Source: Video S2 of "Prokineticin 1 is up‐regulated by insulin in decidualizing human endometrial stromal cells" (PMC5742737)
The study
The authors use primary stromal cells isolated from endometrial biopsies of healthy, regularly cycling women to study how insulin affects the secreted angiogenic factor prokineticin 1 (PROK1), and what PROK1 does to endometrial stromal cells and trophoblast cell lines.

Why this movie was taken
It is the PROK1-treated condition of a wound healing assay; a separate movie shows cells without PROK1. Undifferentiated (not decidualized) stromal cells were grown to confluency, scratched with a 200-µl pipette tip, washed, and given medium with 2% charcoal-stripped serum and 50 ng/ml PROK1. No fluorescent marker is described; the image is greyscale. It was filmed at 37°C and 5% CO2 with a 10× objective as tiled fields, one capture every 15 min for 24 h (96 frames). There is a single panel with black borders above and below. Scale bar 500 µm (red); no clock is printed.

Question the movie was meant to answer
How do the stromal cells on either side of the scratch behave over 24 h in the presence of PROK1, and what happens to the cell-free gap?

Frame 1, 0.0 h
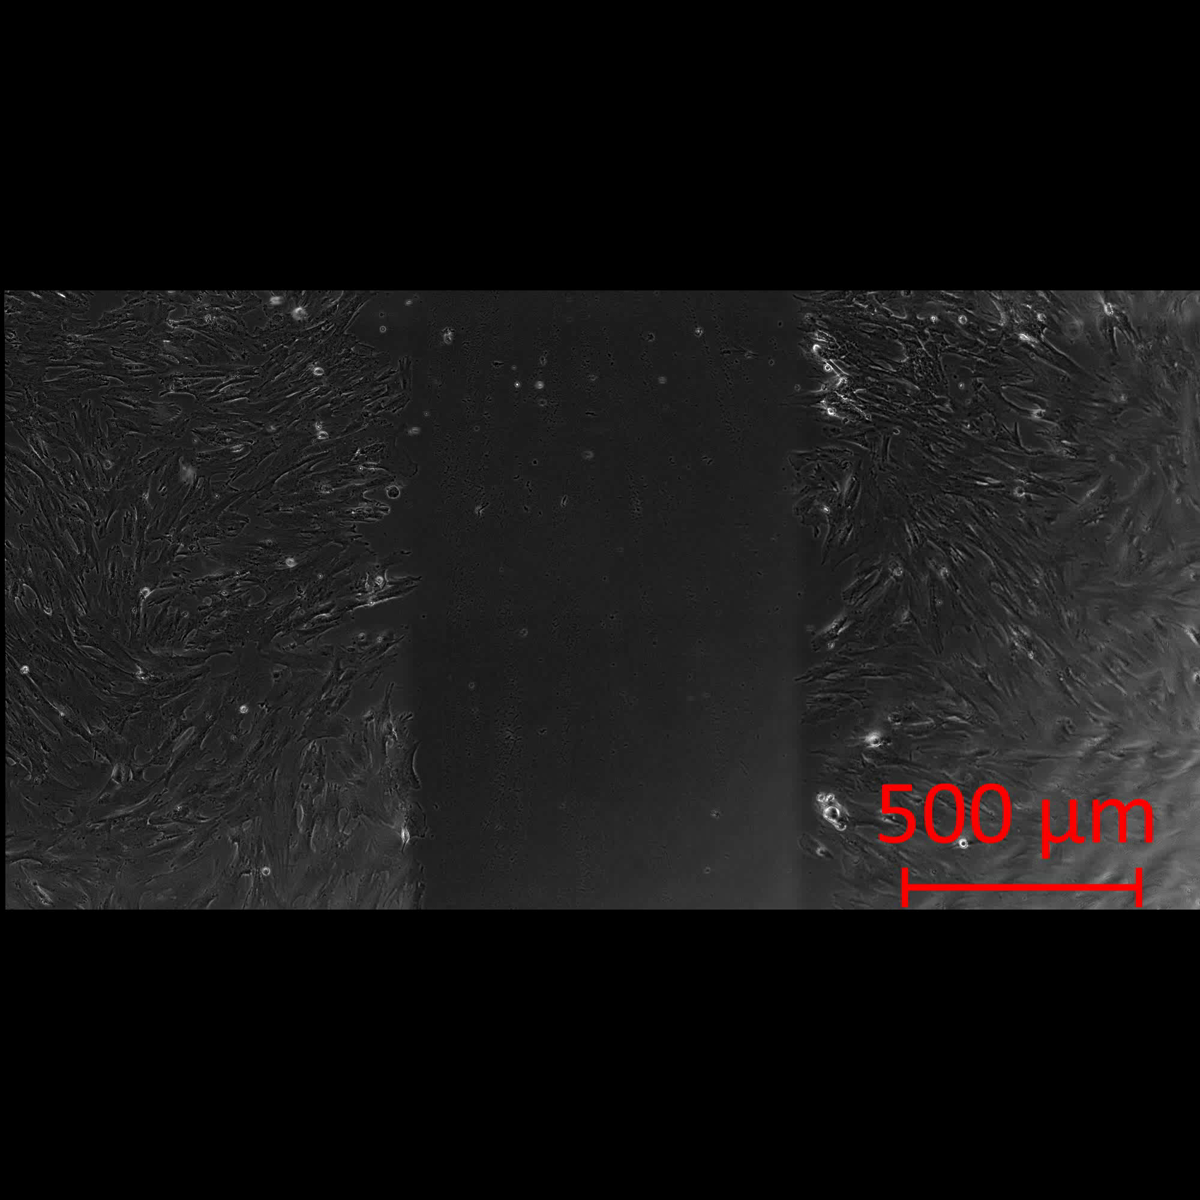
Endometrial stromal cells are the fibroblast-like cells of the uterine lining, a tissue that is shed and repaired every cycle, so moving into a denuded area is part of their normal work. They crawl by pushing out actin-rich lamellipodia, gripping the matrix through integrins and contracting the rear with myosin. Being mesenchymal, they tend to migrate as loosely connected individuals rather than as a sealed epithelial sheet. PROK1 signals through the G protein-coupled receptors PROKR1 and PROKR2, which in other cells feed into calcium and ERK pathways. The assay asks how PROK1-exposed cells respond to open space; with 2% stripped serum, division is probably limited but not abolished, and any effect of PROK1 itself needs the untreated movie for comparison.

At the start, the monolayer is freshly wounded and migration has not yet visibly begun. Spindle-shaped cells pack into swirling, locally aligned bundles on both sides, as confluent fibroblasts do by contact guidance from their neighbours. Between them lies a nearly cell-free lane roughly 800 µm wide with fairly straight borders. Bright, rounded clumps along one margin are probably cells damaged or peeled back by the tip, and the small specks in the lane are likely debris or detached cells.

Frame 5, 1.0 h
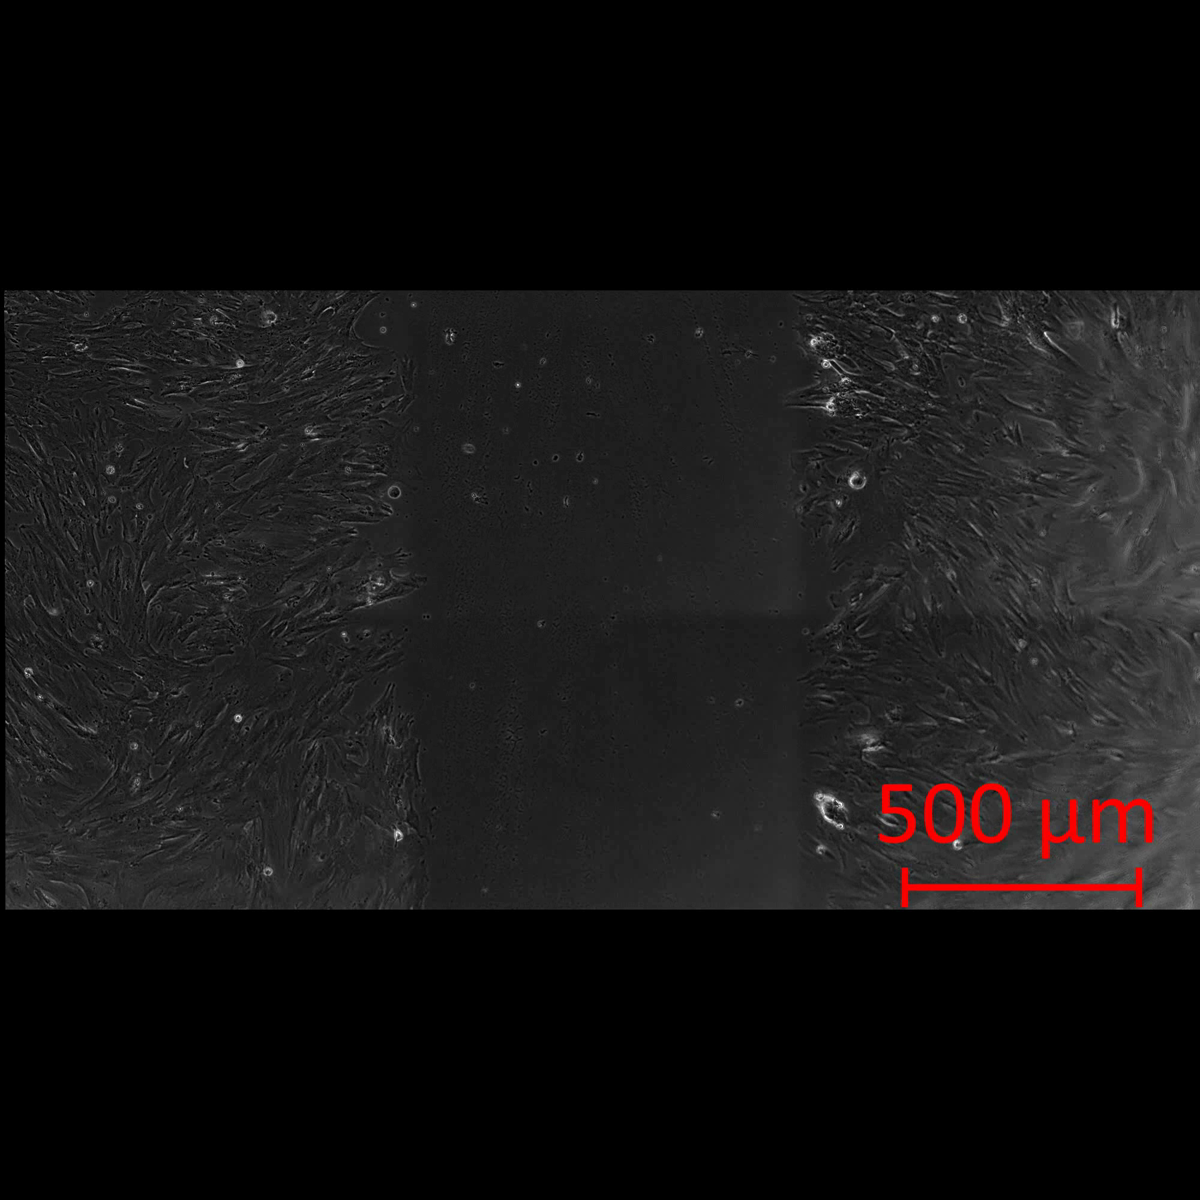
The stromal cells are still in the lag before net migration. Both margins lie almost where they were and the lane remains about 800 µm wide, so any advance in this first hour is too small to separate from the uneven edge. In other fibroblast wounds, cells use this time to rebuild adhesions, polarise and form lamellipodia toward the free space. Here, a few thin processes beside the damaged clump may be the first such extensions, but they are not yet a moving front.

The clearest change is in one cell just behind that margin, below the clump: it shortens from a spindle to an oval by about 0.5 h, then to a bright-rimmed sphere. Its speed fits mitotic rounding, in which cells dismantle focal adhesions and stiffen their cortex, but injury-related detachment would look the same until daughters appear. Several specks in the lane shift or vanish between captures, supporting loose debris or unattached cells rather than migrants.

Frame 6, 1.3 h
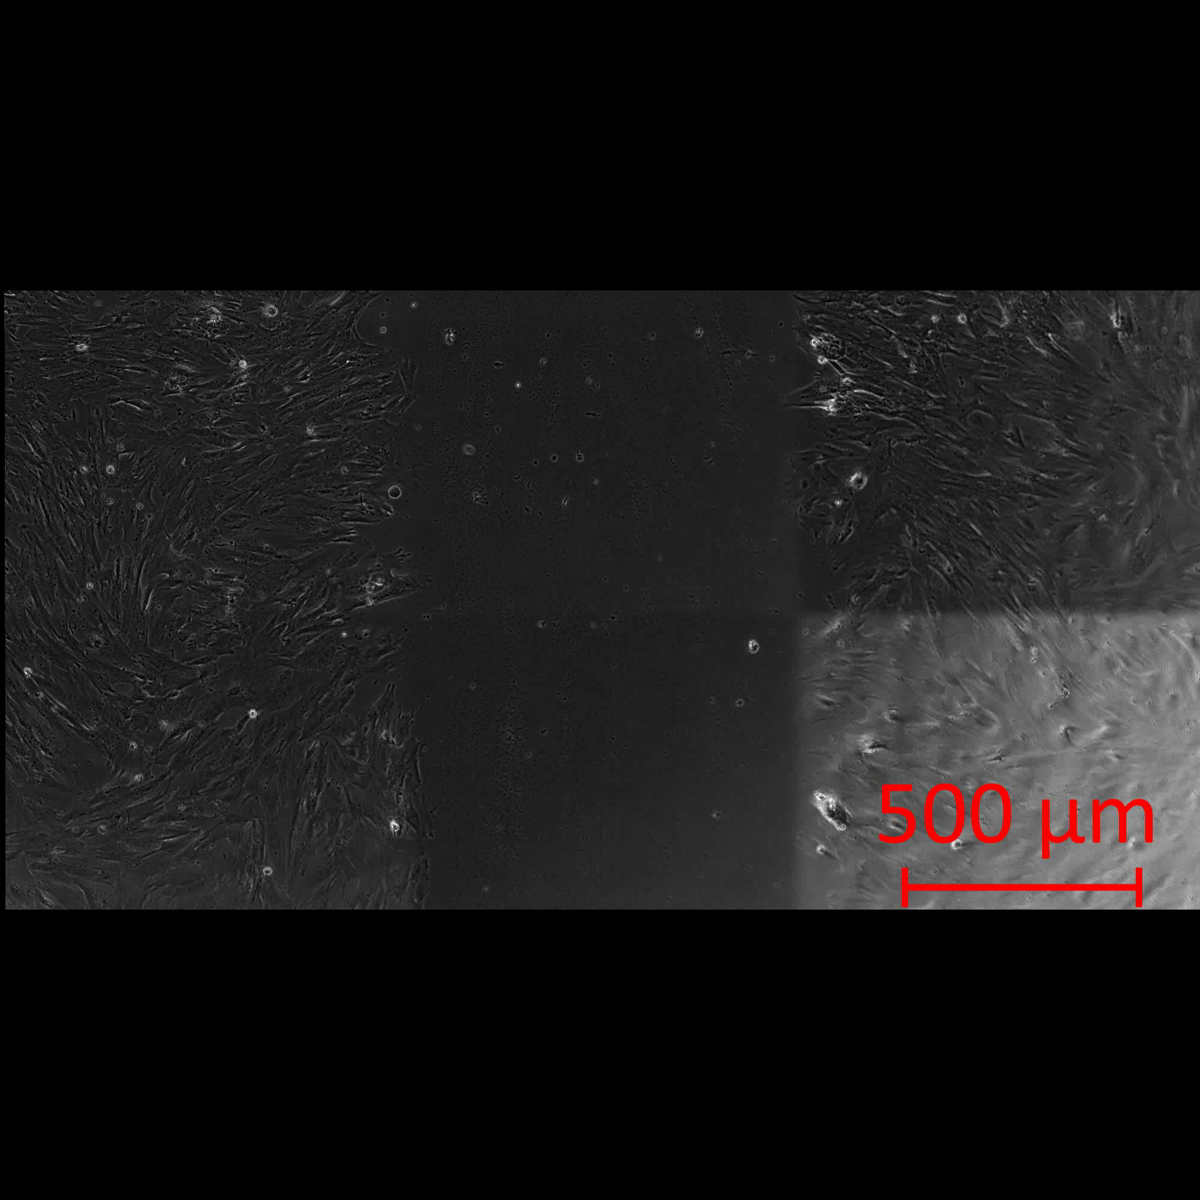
The stromal cells are still in their pre-migratory lag. Over these 15 minutes neither margin makes a measurable advance and the lane stays about 800 µm wide. That is expected, because fibroblast-like cells usually crawl at tens of micrometres per hour or less, so one interval yields only a few micrometres even once they start. Behind the edges the spindle cells keep their swirling alignment, so they have not visibly reoriented toward the free space. The sudden brightening of one block of the monolayer follows a tile boundary and is illumination, not a cell response.

The rounded cell behind the damaged margin remains compact and bright-rimmed, with no clearly separated daughters. Mitosis is still plausible, since metaphase and anaphase commonly take longer than this, but detachment is not excluded. A bright round body has newly appeared in the lane, far from any advancing edge; it is probably a loose cell or debris that drifted in, as no cell could crawl that far in 15 minutes.

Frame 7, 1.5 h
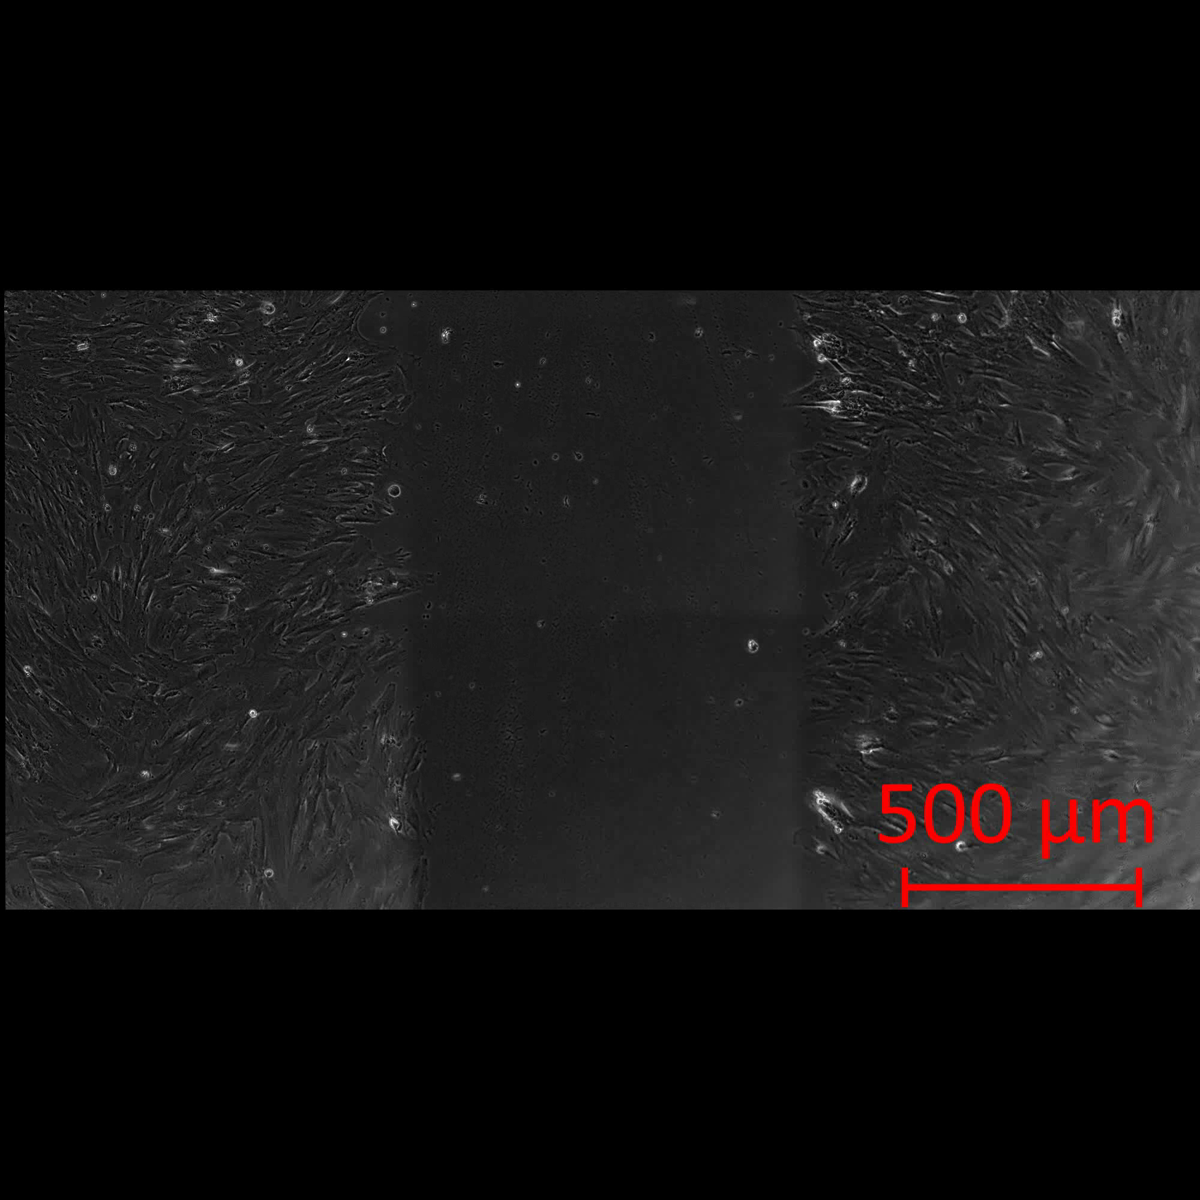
The stromal cells are still preparing rather than migrating: neither margin has measurably advanced and the lane remains about 800 µm wide. With the tile's lighting and contrast back to normal, the cells there show intact spindles in aligned bundles, so the earlier brightening did not reflect loss of cells or spreading.

The rounded cell behind the damaged margin, below the upper clump, now looks less spherical and more drawn out along one axis. Anaphase elongation would do this as the spindle separates the chromosomes, roughly an hour after rounding began, but I cannot see a cleavage furrow or two clear daughters. A cell re-spreading after injury, or tilting as it loosens, remains possible.

The bright body that appeared in the lane has kept its position, so it has probably settled on the dish, perhaps weakly attached. Other specks nearby vanish or appear, as expected of loose material, and none has spread into a migrating cell.

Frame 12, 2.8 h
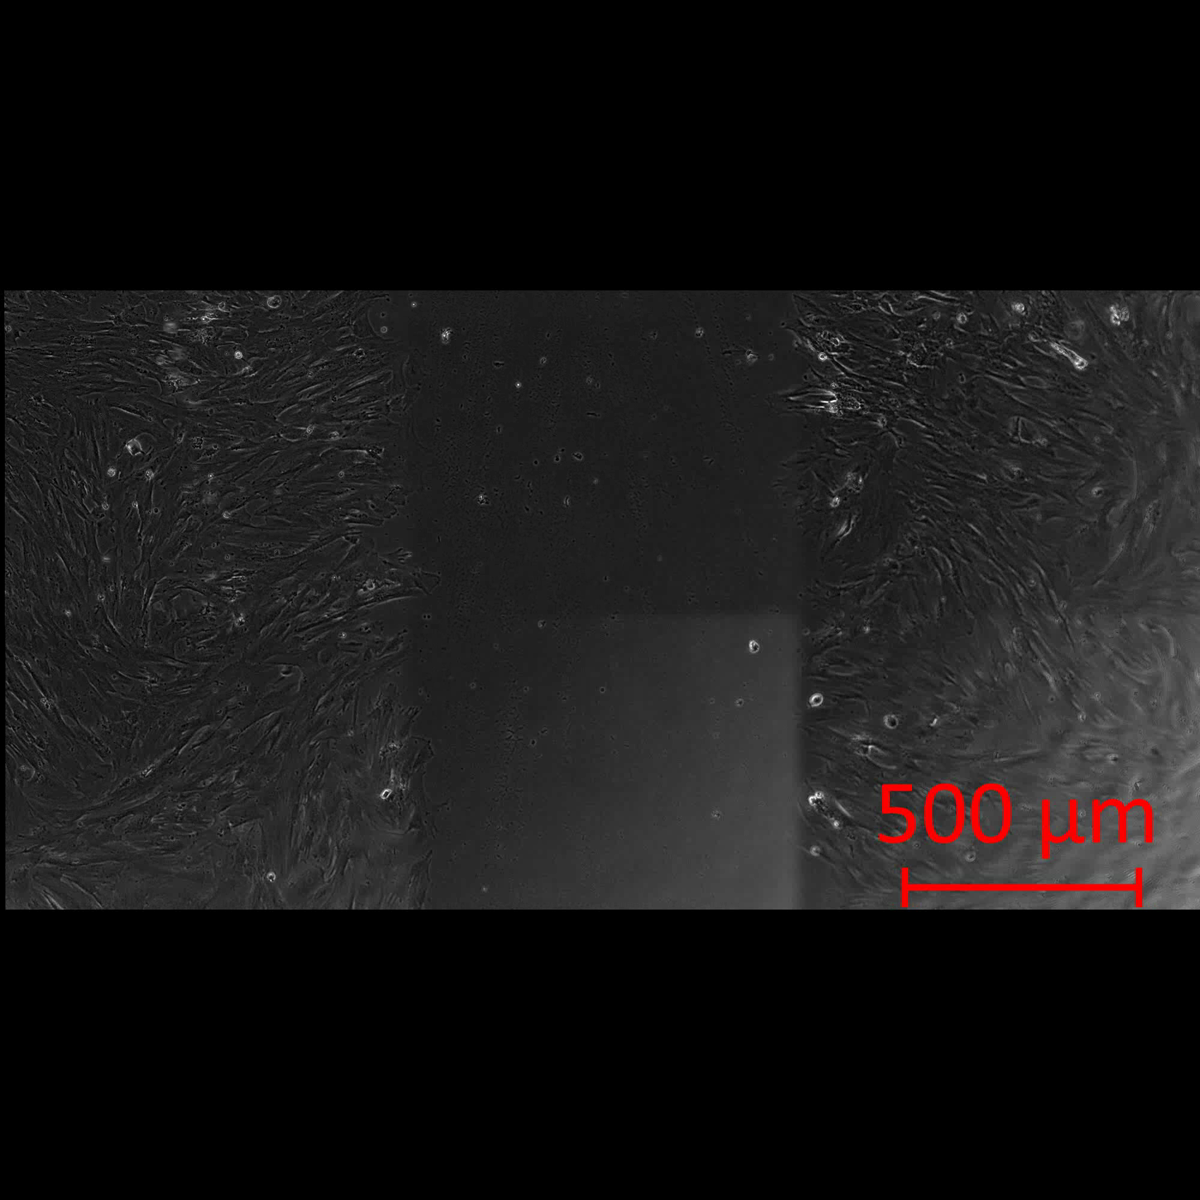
The stromal cells are now moving from preparation into the earliest phase of migration. Along both margins, some edge cells extend processes into the free space. They are clearest midway along and low down on the undamaged border, and beside the upper clump opposite. Local gains are only tens of micrometres, so the lane is still about 800 µm wide. The uneven edge fits cells polarising individually, probably with Rac-driven protrusion and new integrin adhesions ahead of body movement. Behind the margins, the spindle bundles keep their swirling alignment.

The upper clump looks less piled up, with more elongated cells at its edge; some injured cells have probably re-spread and others come loose. The rounded cell below it is less compact and more irregular, which suits re-spreading after mitosis or injury, but I cannot resolve two daughters. On the same side, two more cells become bright and round near the lower margin by 2.5–2.8 h; they are possible mitoses, or cells detaching. A round cell at the opposite margin is gone by 2.5 h, either lost or flattened.

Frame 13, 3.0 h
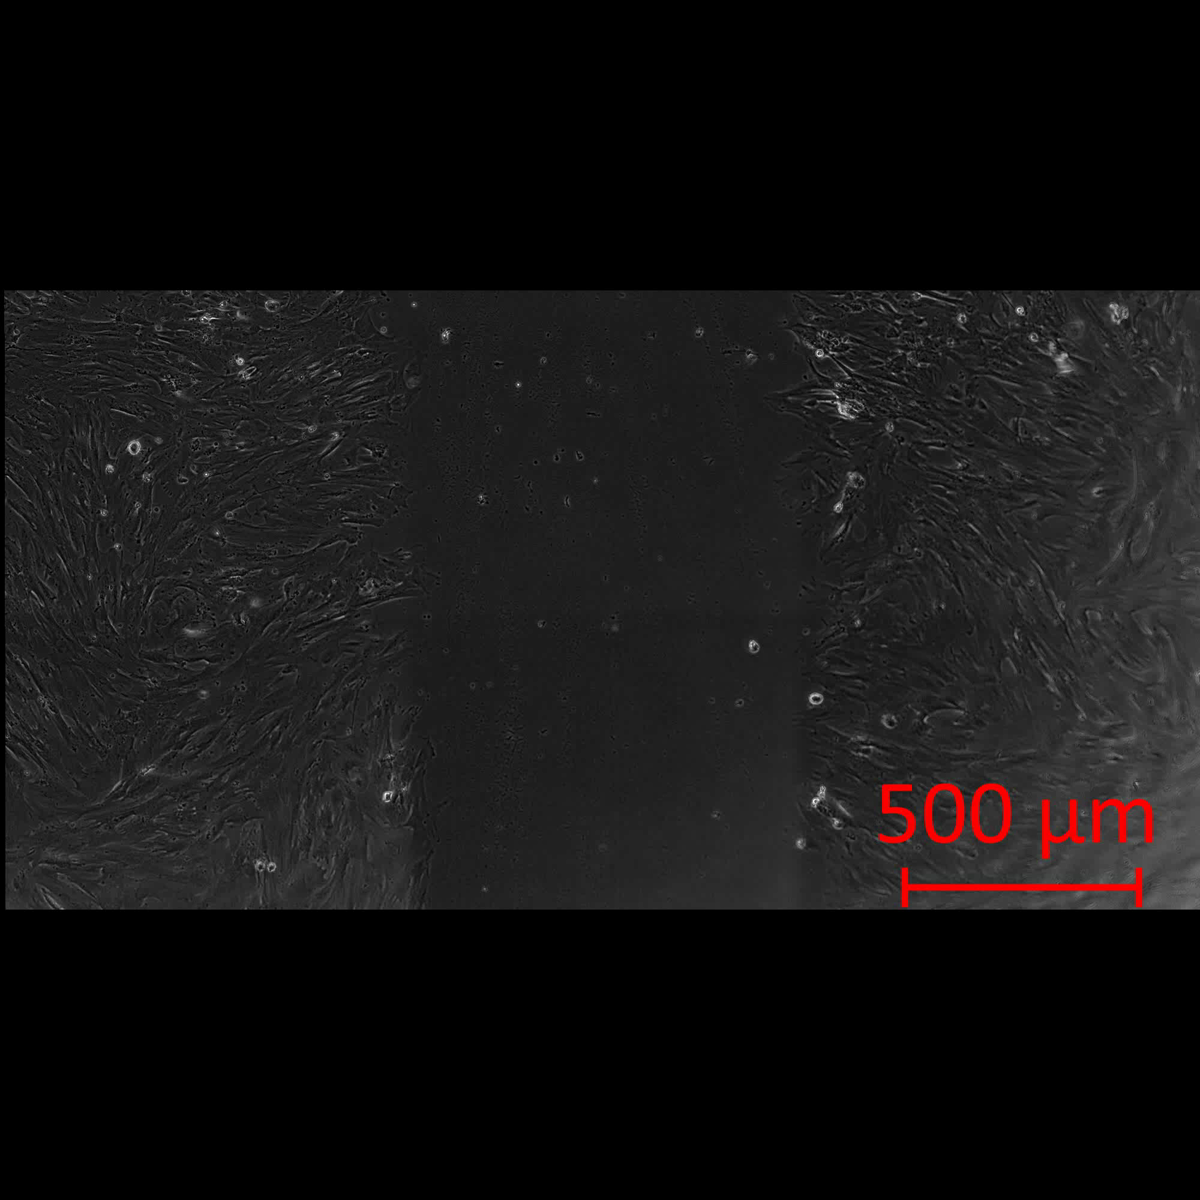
The stromal cells remain in early, slow migration, with a hint that some may soon divide. Neither margin advances measurably and the lane stays about 800 µm wide; edge cells on both sides keep their short processes, as expected when 15 minutes of crawling yields only a few micrometres. The tile over the lower lane darkening is illumination, not cell movement.

In the lower monolayer on the undamaged side, a small round body that has sat unchanged since the start now has a second one of the same size, roughly 20 µm across, beside it. Cytokinesis would follow an hour or so of rounding and leave two smaller daughters, so two loosely attached cells lying together fits better. Higher on that side, an irregular bright cell has become a compact sphere, possibly entering mitosis.

At the damaged margin, the upper of the two rounded cells stays round, still undivided. A lower one shifts about 30 µm toward the lane, faster than these cells usually crawl, so it is probably loosely attached and drifting rather than migrating.

